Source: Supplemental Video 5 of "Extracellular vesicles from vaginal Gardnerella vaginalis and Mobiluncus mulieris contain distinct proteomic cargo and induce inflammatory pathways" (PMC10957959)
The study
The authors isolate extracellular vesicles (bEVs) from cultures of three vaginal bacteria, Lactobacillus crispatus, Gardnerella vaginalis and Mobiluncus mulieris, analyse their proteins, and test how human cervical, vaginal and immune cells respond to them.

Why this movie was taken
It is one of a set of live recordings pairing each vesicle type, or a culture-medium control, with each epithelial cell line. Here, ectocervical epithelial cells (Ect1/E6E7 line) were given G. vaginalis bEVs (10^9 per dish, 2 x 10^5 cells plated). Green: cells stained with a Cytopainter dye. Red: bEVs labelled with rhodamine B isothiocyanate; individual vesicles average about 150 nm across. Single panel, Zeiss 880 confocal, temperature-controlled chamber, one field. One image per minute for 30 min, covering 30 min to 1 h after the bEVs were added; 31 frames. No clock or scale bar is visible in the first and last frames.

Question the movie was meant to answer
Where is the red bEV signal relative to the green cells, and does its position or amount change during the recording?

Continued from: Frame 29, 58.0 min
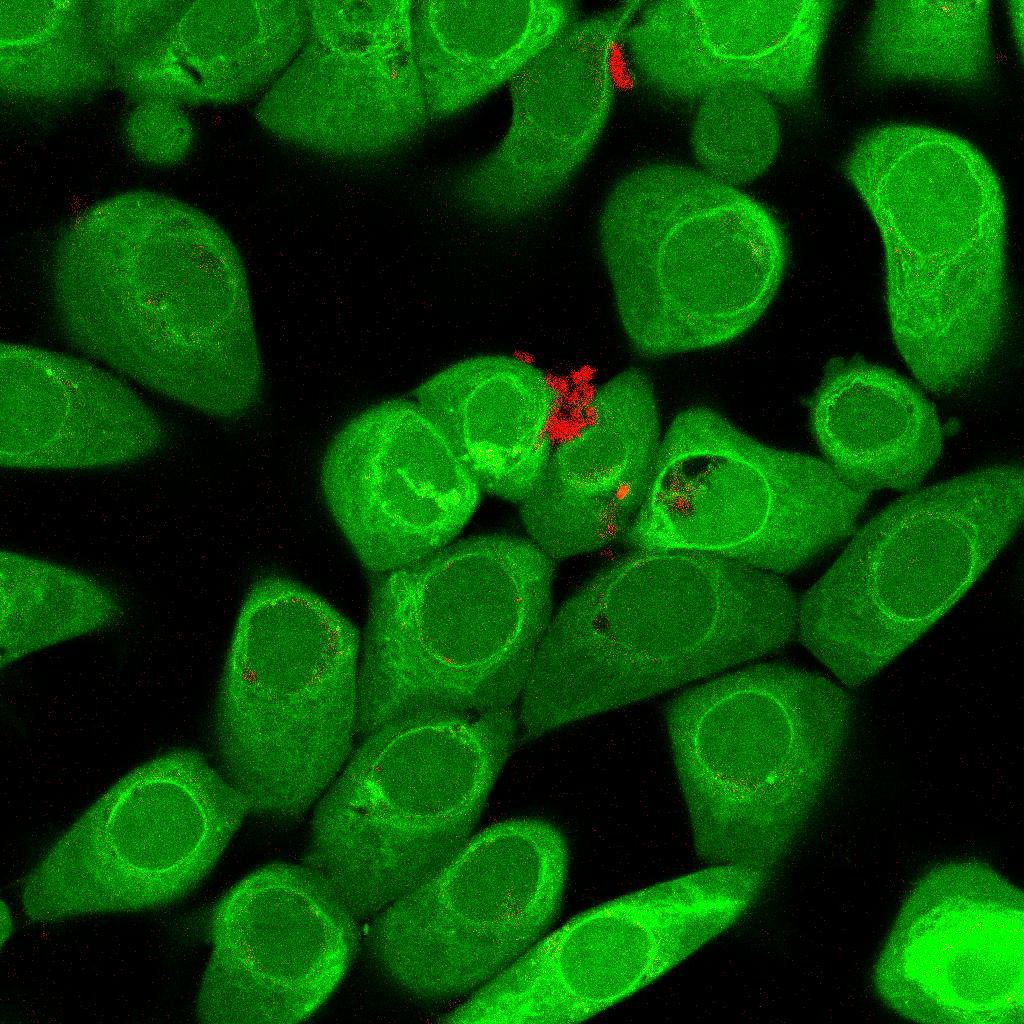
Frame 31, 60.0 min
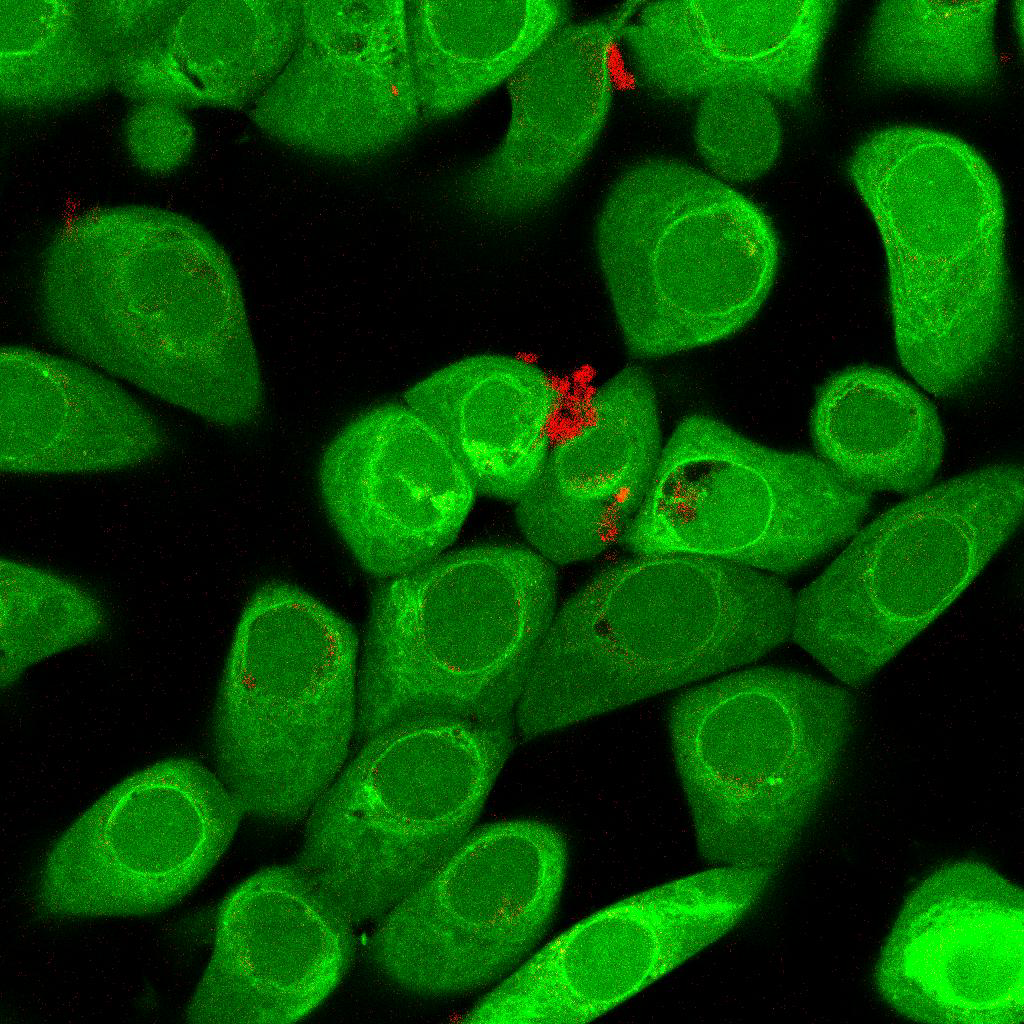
The epithelial cells end the hour with bEVs both at their surfaces and apparently inside, and with more rhodamine in the cells around the largest clump than at the start. In the cell touching it, signal between the compact spot and the lower junction nearly doubles from 58 to 60 min as the trail becomes denser and more continuous. Vesicles may be gathering in endosomes, but the nuclear rim and its specks also remain in view, so better focus on existing material is equally plausible. The large clump shows no matching loss.

The small rounded cell keeps its blebs at 59 min and is smooth by 60 min. Such rapid reversal fits actin-driven retraction and argues against irreversible death, though a focus shift could hide them.

As the migrating cell shifts, its marginal clump becomes more distinct and projects beyond the cell body, still at only about a fifth of its strongest early signal, while specks near its nucleus fade, so no inward transfer is evident. Specks beside the vacuole-like space keep the high level reached at 57–58 min. Some uptake therefore probably preceded recording, and the local gains in two neighbouring cells are compatible with continued uptake; proving it would need z-stacks and an endosomal marker.

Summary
Ectocervical epithelial cells meet G. vaginalis bEVs at their plasma membrane, where vesicles can bind, aggregate or enter by endocytosis. By 30 min, large rhodamine-labelled clumps already sit at the margins of a few cells, and faint specks lie beside many nuclei, a position that fits endosomes or lysosomes loaded before recording. In intestinal epithelial cells, rhodamine-labelled E. coli vesicles overlap endosome and lysosome markers by 30 min (PMC4972321). Over the next 30 min the largest clump, beside a rounded pair, stays nearly constant and becomes wedged against a neighbour that enters view from 31 min and proves to be a whole cell by 58 min. That neighbour gains a compact spot from 44 min and a trail of specks from 55 to 60 min. In the next cell, specks beside a vacuole-like space increase from 36 min to the end. A migrating cell carries a clump at its margin, but most of that clump's signal leaves the plane by 49 min and only about a fifth is back by 60 min. Meanwhile a gap opens in the island at about 34 min and grows until 60 min, when it is about as large as a cell. A blebbing cell smooths by 33 min, and most cells stay spread and motile, so no widespread acute death is seen.

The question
The movie answers this partly. The bEV signal is mostly in clumps at cell margins, with weaker specks beside nuclei and around vacuole-like spaces. The area covered by specks outside the marginal clumps stays level until about 39 min and nearly doubles by 60 min, mainly in two neighbouring cells. Beside the vacuole-like space, signal rises more than tenfold from 30 to 60 min, almost fourfold of it after 38 min, while the empty part of the space keeps its size from 42 min. The compact spot in the cell touching the largest clump roughly triples from 46 to 58 min. These gains are compatible with continued uptake. They do not prove it, because cells shift through the single optical plane, and no vesicle is seen crossing a membrane. The largest clump loses only about a tenth of its peak signal. The medium-control movie of the same cell line shows no such specks, so they are not simple dye bleed-through, although its display settings may differ.

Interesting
1. Two neighbouring cells show Cytopainter-excluding spaces beside their nuclei, one from 30 min and another distinct by 46 min, with rhodamine specks nearby. They may be swollen endosomes or lysosomes, perhaps enlarged by vesicle cargo. I am moderately sure they are vacuoles, but doubt that bEVs are needed, since a cell in the medium control has a similar round space without specks. LAMP1 or Rab7 reporters, z-stacks and counts across controls would test this.

2. The island loosens as its central gap widens from 34 to 60 min. Vesicle proteins could weaken junctions, but cells in the medium control also pull apart, so ordinary motility or imaging stress is the simpler reading. A rising optical plane could add to it, since fine edge projections fade early. I am confident of the gap, not of its cause. E-cadherin imaging, barrier resistance and matched counts would help.

3. Vesicle load is very uneven: a few cells bear clumps, while many show only faint specks. Clumps may form in the medium before landing, or particular cells may capture vesicles on projections. Fragments appear briefly in open space at 44, 45, 48 and 51 min, so loose aggregates exist, though cells could have shed them. I am confident of the unevenness, with no preference between causes. Sizing vesicles in medium before addition, actin labelling and a free-dye control would separate these.

